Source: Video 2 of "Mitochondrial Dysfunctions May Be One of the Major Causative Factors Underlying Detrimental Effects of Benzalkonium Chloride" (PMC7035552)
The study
The authors test how benzalkonium chloride (BAC), a cationic quaternary ammonium preservative used in eye drops, nasal sprays and cosmetics, acts on isolated rat liver mitochondria and on living yeast cells.

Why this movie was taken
It follows mitochondria in single living cells of the yeast Dipodascus magnusii, whose cells are unusually large, during exposure to 45 µM BAC; Video 1 is the untreated control. Exponentially growing cells were washed, stained with 200 nM MitoTracker Green FM for 30 min, then exposed to BAC and imaged. The dye (shown in greyscale) labels mitochondria independently of membrane potential. Single panel, fluorescence microscope, 100x oil objective, one frame every 30 s for 25 min (51 frames); the printed clock runs from 00:00 to 25:00 (min:s). Scale bar 10 µm. The exact delay between adding BAC and the first frame is not stated.

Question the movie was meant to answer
Does the shape or arrangement of mitochondria in single living yeast cells change during exposure to BAC, and if so, how and when?

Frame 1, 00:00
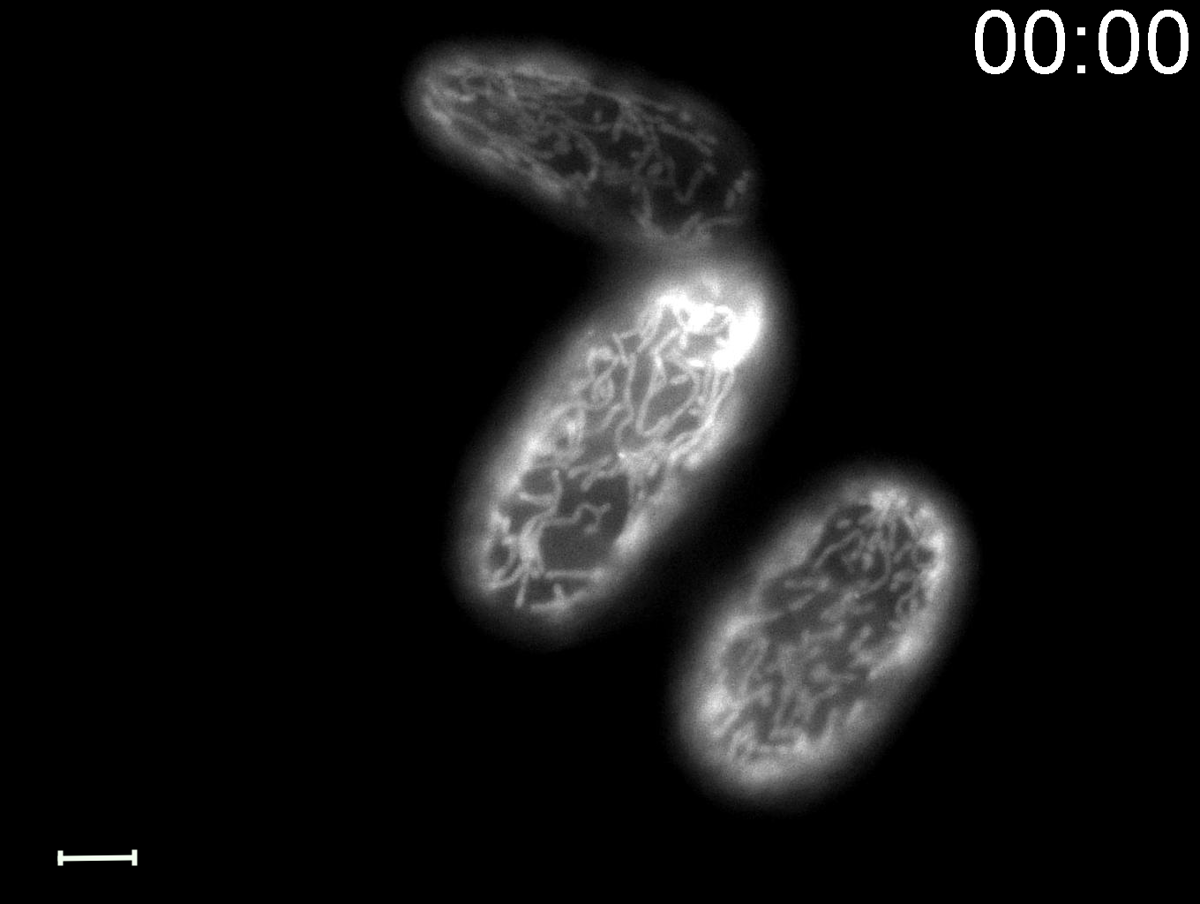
Three living Dipodascus magnusii cells, each several tens of micrometres long, still carry largely filamentous mitochondria at the start of the recording. Two of them meet end to end, probably as products of recent division. In other fungi, such tubules lie mostly in the cortical cytoplasm, and their form reflects a balance between fusion (Fzo1 and Mgm1 in budding yeast) and Dnm1-driven fission, with actin or microtubules positioning them. This balance lets mitochondria share contents and be passed on to daughters.

BAC is a lipophilic cation that could gather in energized mitochondria, disturb respiration and membranes, and so tip the balance toward fragmentation or swelling. It could also damage the plasma membrane. MitoTracker Green reports where the mitochondria are and what shape they take, not whether they are energized.

The middle cell holds long, curved and branching tubules that skirt unlabelled spaces, probably vacuoles, with a dense mass of mitochondria at the end facing its neighbour. The upper cell has thin, long filaments. The separate cell has mostly shorter rods, which could be natural variation, tubules leaving the focal plane, or an early BAC effect, since exposure had begun an unknown time earlier. None of the cells shows wholesale fragmentation yet.

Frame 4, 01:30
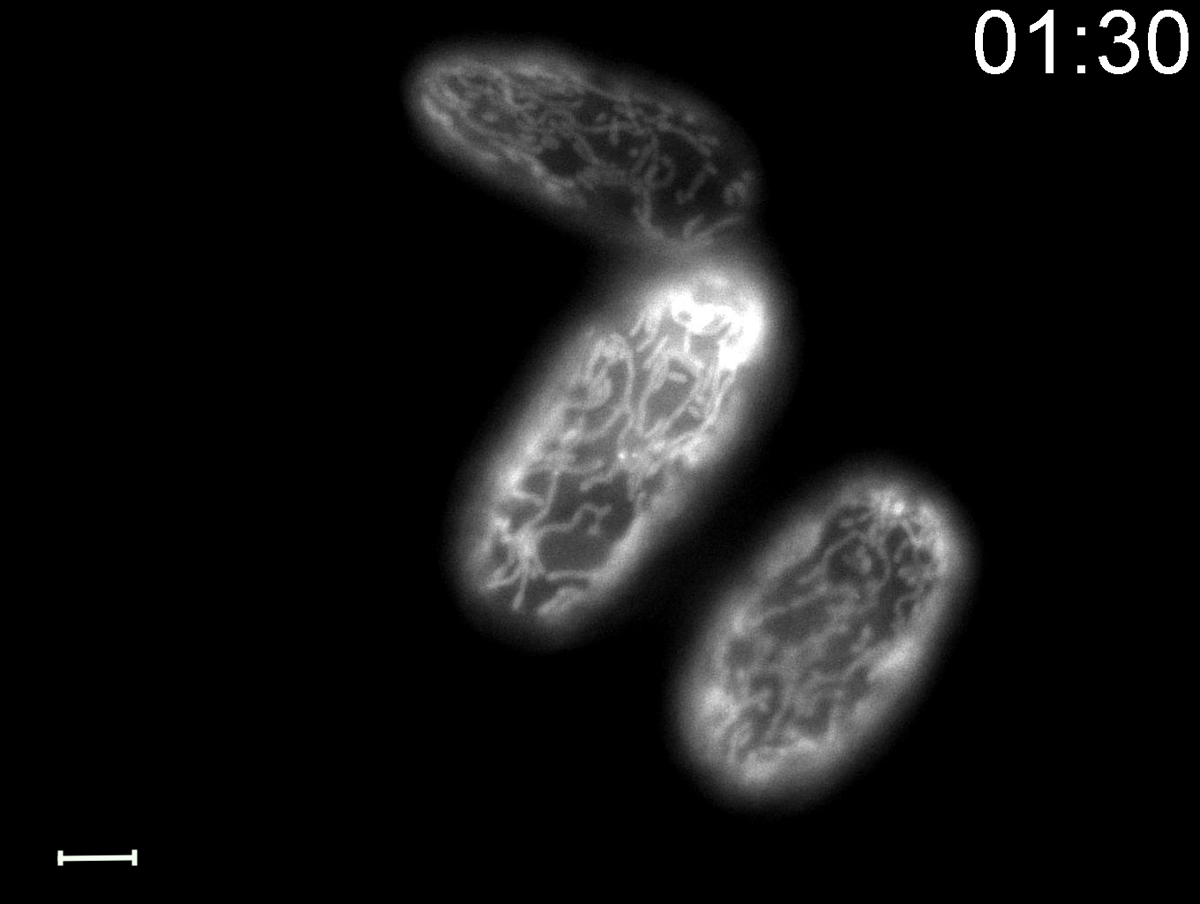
The mitochondria are still being moved and reshaped 90 s into the recording, and no cell has shifted toward fragmentation. In the middle cell, the coiled tubules along one flank rearrange step by step into a longer, smoothly curved strand, and a short rod appears inside the neighbouring loop. Meanwhile the forked tubule in the sparsely filled end barely moves. This local difference suggests that some tubules are being pulled or remodelled while others are held in place, probably by cytoskeletal transport and cortical tethering. A single focal plane cannot separate true fusion or fission from tubules sliding past each other or moving in depth.

The separate cell's mitochondria have not clearly changed form. It drifts a little further out of focus, so neighbouring rods blur together into apparent filaments, and its short rods could still be natural variation or an early BAC effect. The upper cell keeps its filaments with only small shifts. If BAC is already disturbing respiration, it has not yet visibly broken up or swollen the mitochondria.

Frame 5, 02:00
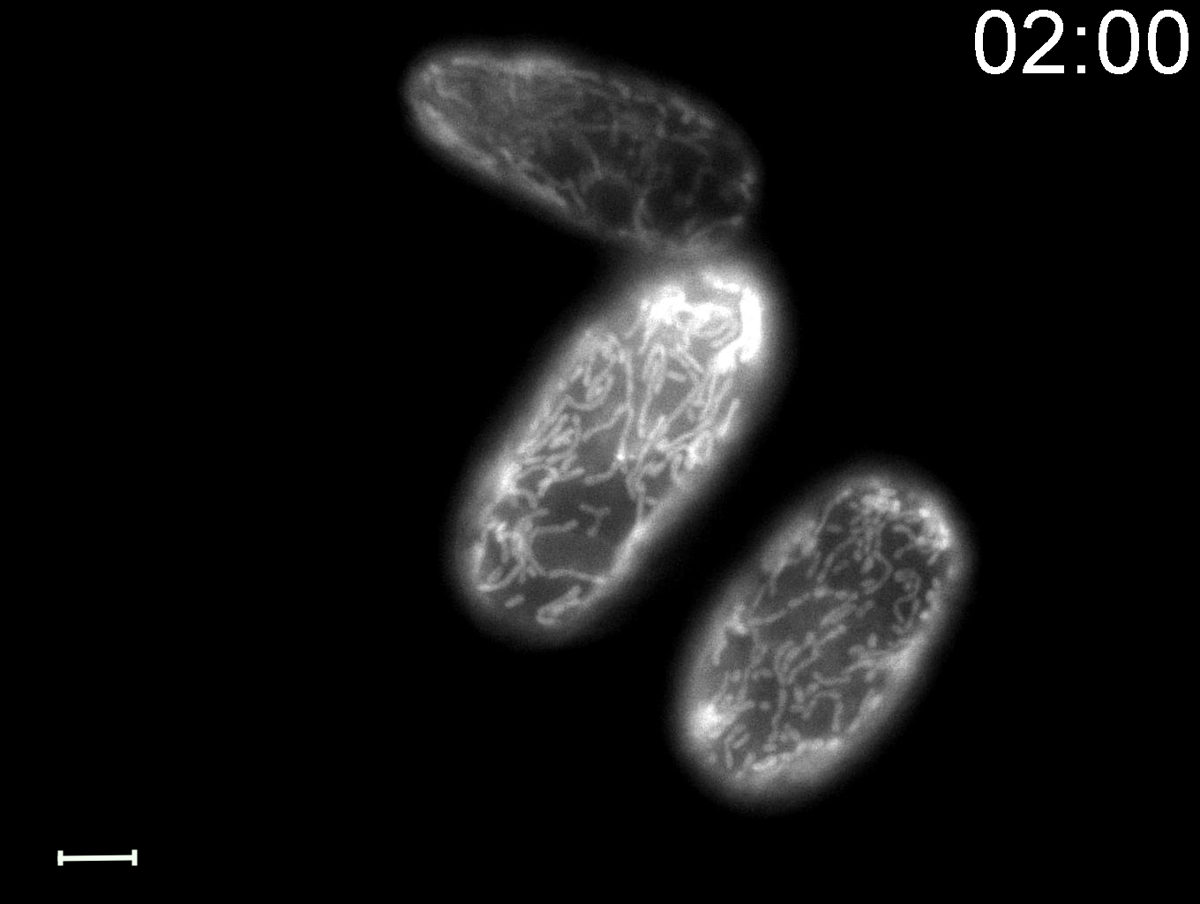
The first likely mitochondrial division appears in the middle cell. The forked tubule that had been anchored and nearly still at its sparsely filled end is now in two parts, a stub still joined to the side cluster and a free Y-shaped piece, with a clear gap between them. The whole field changed focus over this interval, so the link might have dipped out of view, but both ends are sharp, which favours a real cut. A Dnm1-type constriction is the probable mechanism. A single division is also normal turnover, so it does not yet show a BAC effect.

The separate cell, now in much better focus, holds many short rods, dots and a few beaded strands among longer filaments. So its mitochondria are mostly short already, but the earlier blur hides whether they have just divided or were short from the start. The upper cell's tubules now skirt rounded dark spaces, probably vacuoles, but its fainter network mostly reflects the change of focus. The mitochondria remain thin, without general swelling.

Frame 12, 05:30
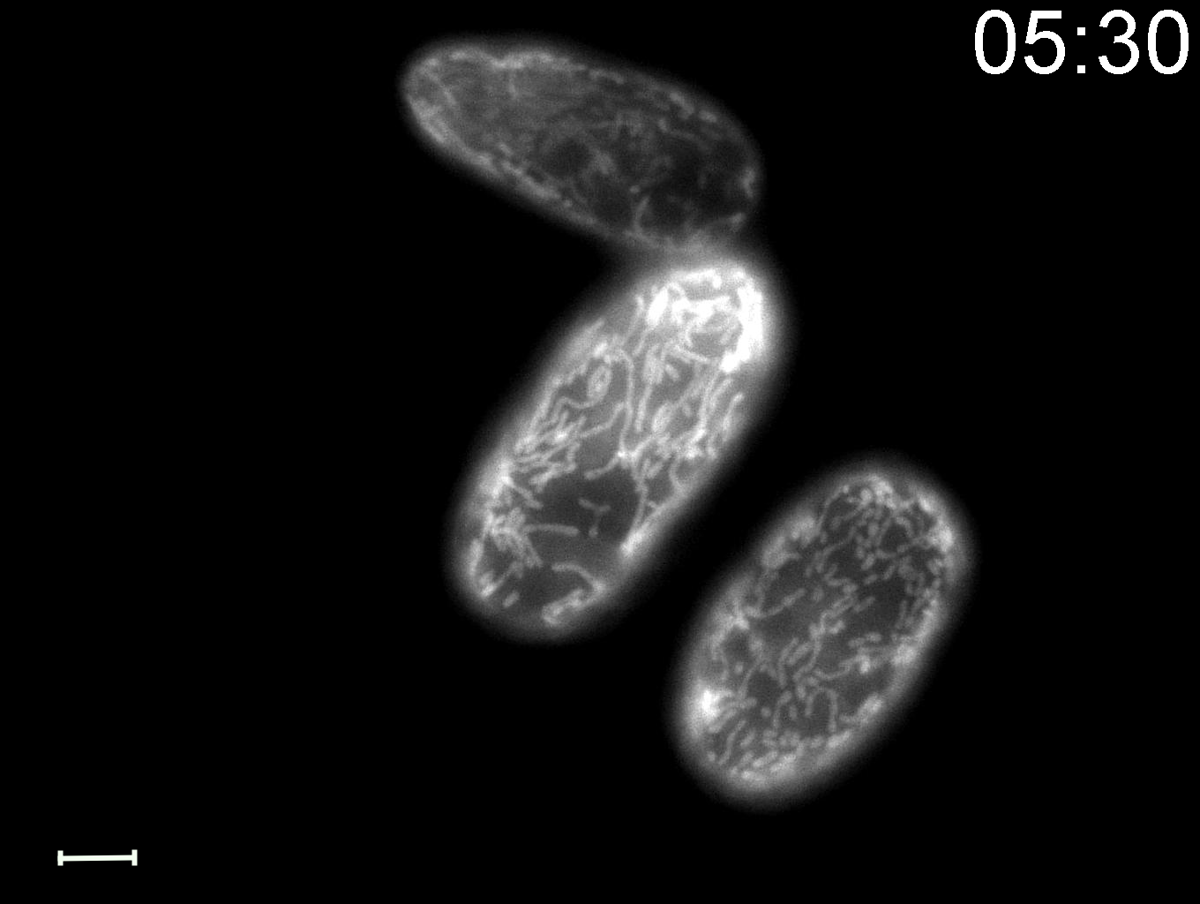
The separate cell's mitochondria stay mostly short, and one of its longer strands loses its outer part. The long beaded strand that ran inward from one flank sheds its far half as separate rods and a dot between 02:30 and 03:30, while the part rooted at the flank persists. Because the pieces remain over successive frames, focus alone is an unlikely cause. Elsewhere in the cell short rods already dominated at 02:00 and the typical length has barely changed, so division here roughly maintains a fragmented state, or exceeds fusion only slightly.

In the middle cell, the Y-shaped piece stays free and nearly in place, supporting the earlier cut, and its stem thins to a fine thread ending in a bead, as before a division. The tubule that bridged the sparsely filled end parts from the side cluster by 02:30, leaving an arc still rooted among the mitochondria at the opposite flank, and the strand along that flank now stops short of it. Probably Dnm1-type fission continues; BAC-impaired inner-membrane energetics might limit refusion, but the dye cannot test this. The mitochondria stay slender, arguing against gross swelling so far. The upper cell's network remains too blurred to judge.

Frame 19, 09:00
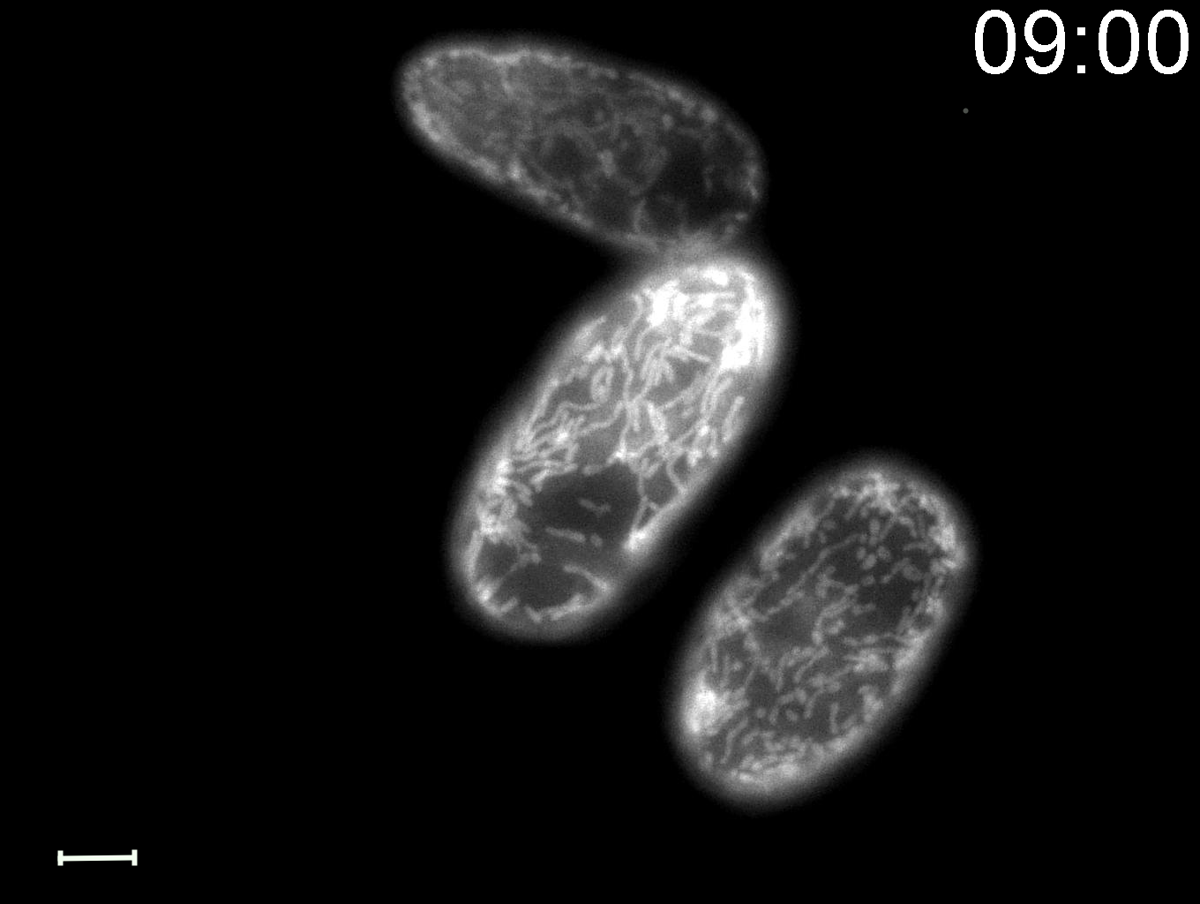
Mitochondrial division continues piece by piece in the middle cell, without collapse of its whole network. At the sparsely filled end, the free Y-shaped mitochondrion first sheds the tip of its stem as a separate dot. The neighbouring stub then loses its link to the side cluster and lies free as a thin, beaded rod. The pieces stay close to where they formed, which favours local cutting, probably by Dnm1, over transport. The denser half still holds long tubules, a ring and a branched mesh along the flank, so its links are more resistant or are still being renewed by fusion.

The separate cell remains dominated by short rods and dots, now more rounded toward one pole. A beaded diagonal strand forms there too, either fragments lining up or a tubule entering focus, so fusion or alignment may not have stopped. The upper cell's cortical filaments look more dotted, suggesting fragmentation, though blur limits this. The fragments remain narrow, so division without swelling still fits best; whether BAC drives it needs the untreated comparison.

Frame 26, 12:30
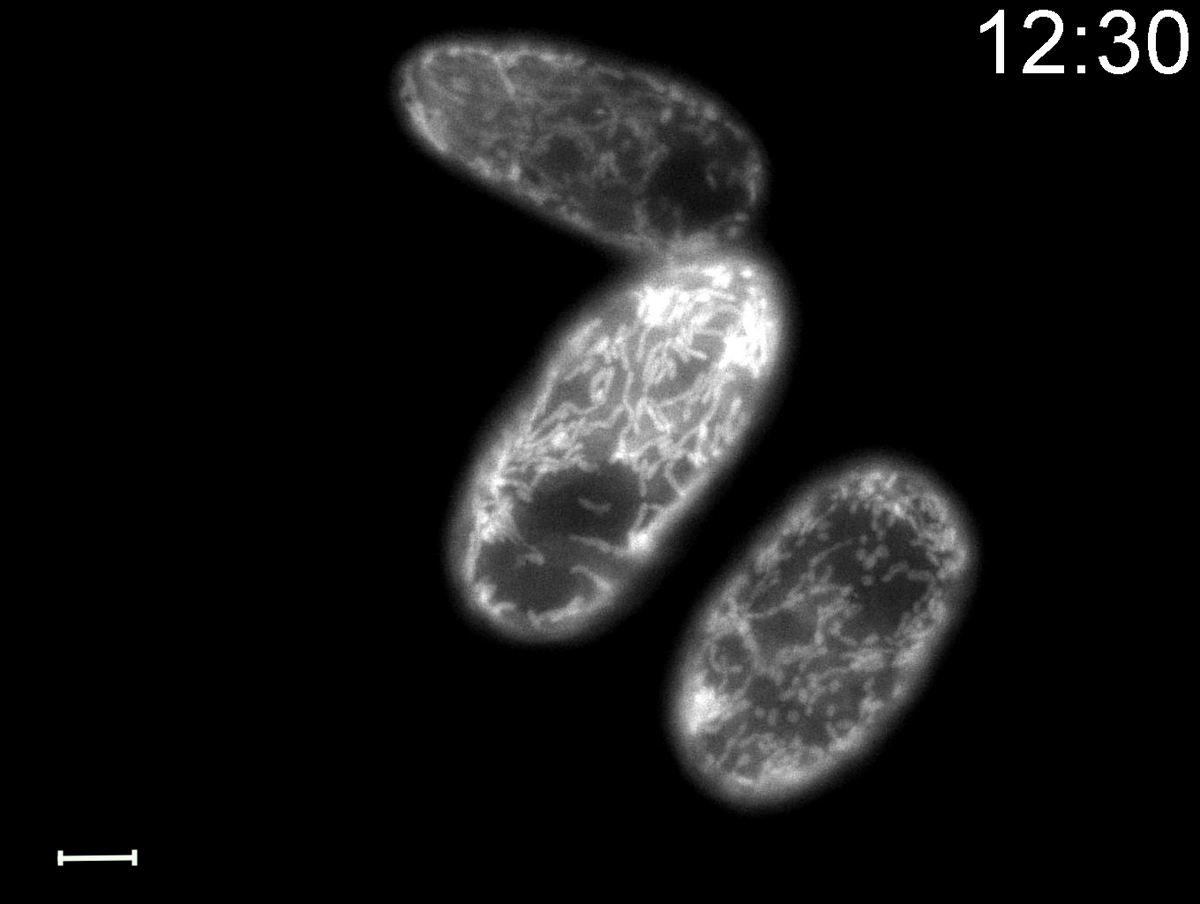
Short mitochondria are still being moved as well as cut in the middle cell, although movement across the whole cell is slackening. The thin beaded rod freed earlier drifts across the sparsely filled end and reaches the opposite flank, and its detached dot now lies in line with it or has rejoined it. So fragments do not simply stay where they form. Cytoskeletal pulling or cytoplasmic flow could carry the rod, and one focal plane cannot prove fusion. The Y-shaped remnant barely moves, and the denser half keeps its ring and long tubules.

The separate cell stays fragmented rather than breaking up much further. Its beaded diagonal strand is rearranged into shorter stretches, so it was probably a loose alignment or a fragile tubule, and rounded dots stand out over its dark spaces. Its mitochondria keep about the same typical length and show no obvious swelling.

Unlabelled spaces look rounder, darker and clearer in all three cells, perhaps because vacuoles are enlarging or merging, though a small focus shift could do this. All three cells keep their outlines, so there is no sign of lysis.

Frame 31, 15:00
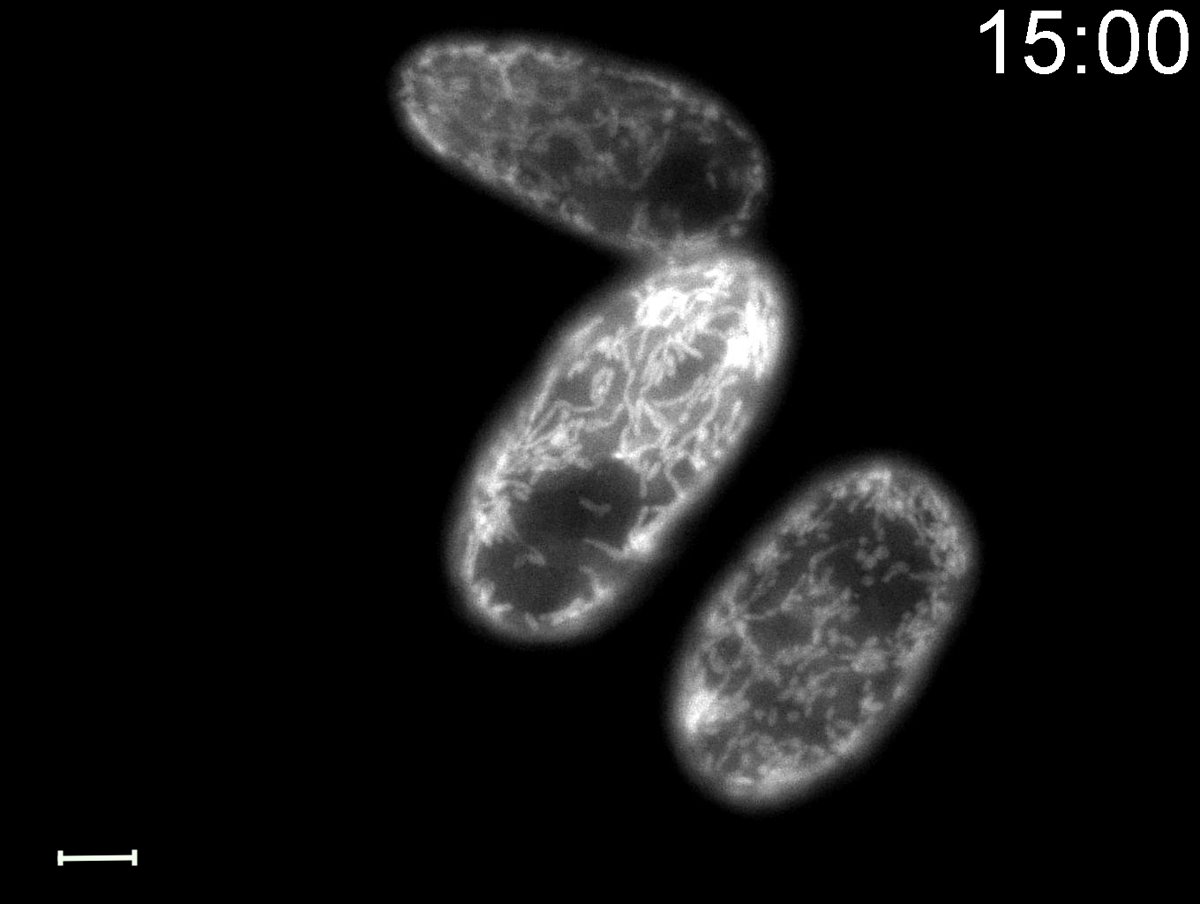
Mitochondrial movement keeps slowing, as it has done step by step since the early minutes, while the fragmented state persists in the separate cell. Local displacement over two minutes averages about 0.2 µm in both the middle and separate cells, roughly half its value at 06:00. In the middle cell, the ring, long tubules and most branch points hold nearly the same places, and the small rod over the large unlabelled space, probably a vacuole, hardly shifts. Less cytoskeletal transport, perhaps because BAC is limiting ATP supply, would explain this, but tethering or stiffer cytoplasm could too, and the dye cannot tell them apart.

The clearest change is at the sparsely filled end. The rod that had reached the flank between the two unlabelled spaces and the arc beside it shorten gradually toward that flank. This could be retraction, trimming by fission, or the rounded spaces pressing the mitochondria aside, though tilting out of the focal plane is possible.

In the separate cell, the dots and rods keep their arrangement, some looking slightly rounder and stubbier, with no clear refusion into long tubules. The middle cell still keeps more long tubules, so the cells differ. All three outlines stay intact.

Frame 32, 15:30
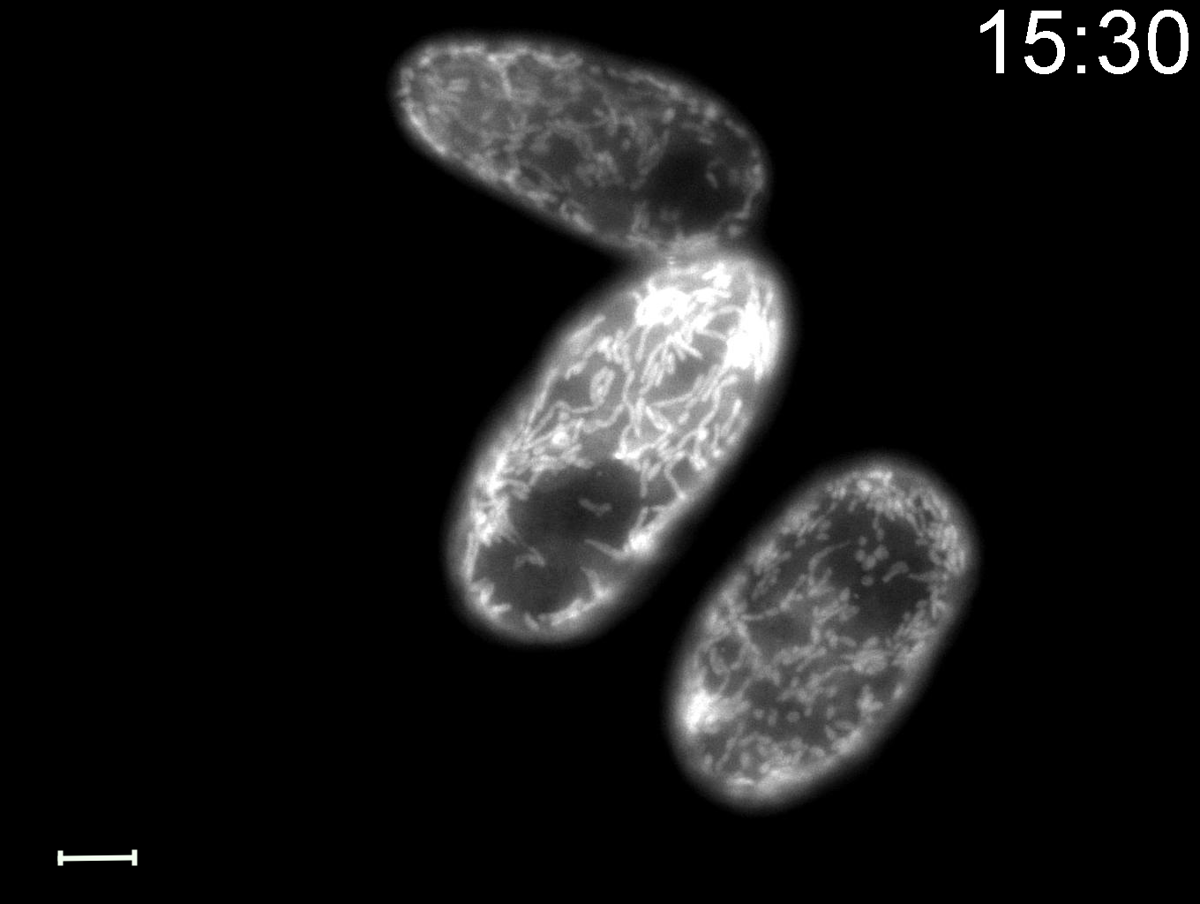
The mitochondria hold their arrangement over these 30 s, with no clear new division, fusion or swelling. In the middle cell, the ring, the branch points, the rod over the large unlabelled space and the forked remnant all stay in place, which extends the slowdown in movement. All three cells and the spaces inside them become a few per cent brighter and less grainy at once, with little change in mitochondrial width or contrast, which fits a change in exposure or display rather than added dye uptake.

The cleaner view refines two earlier readings. In the separate cell, many mitochondria near the poles resolve as slender short rods, although a cluster of truly dot-like mitochondria remains beside an unlabelled space. In the middle cell, the denser half contains many short, parallel rods among its long tubules, so its network is less continuous than it seemed. The upper cell also shows short rods and filaments inside. Fragmentation is therefore partial and uneven, with the pieces still thin; whether BAC causes it still depends on the untreated control.

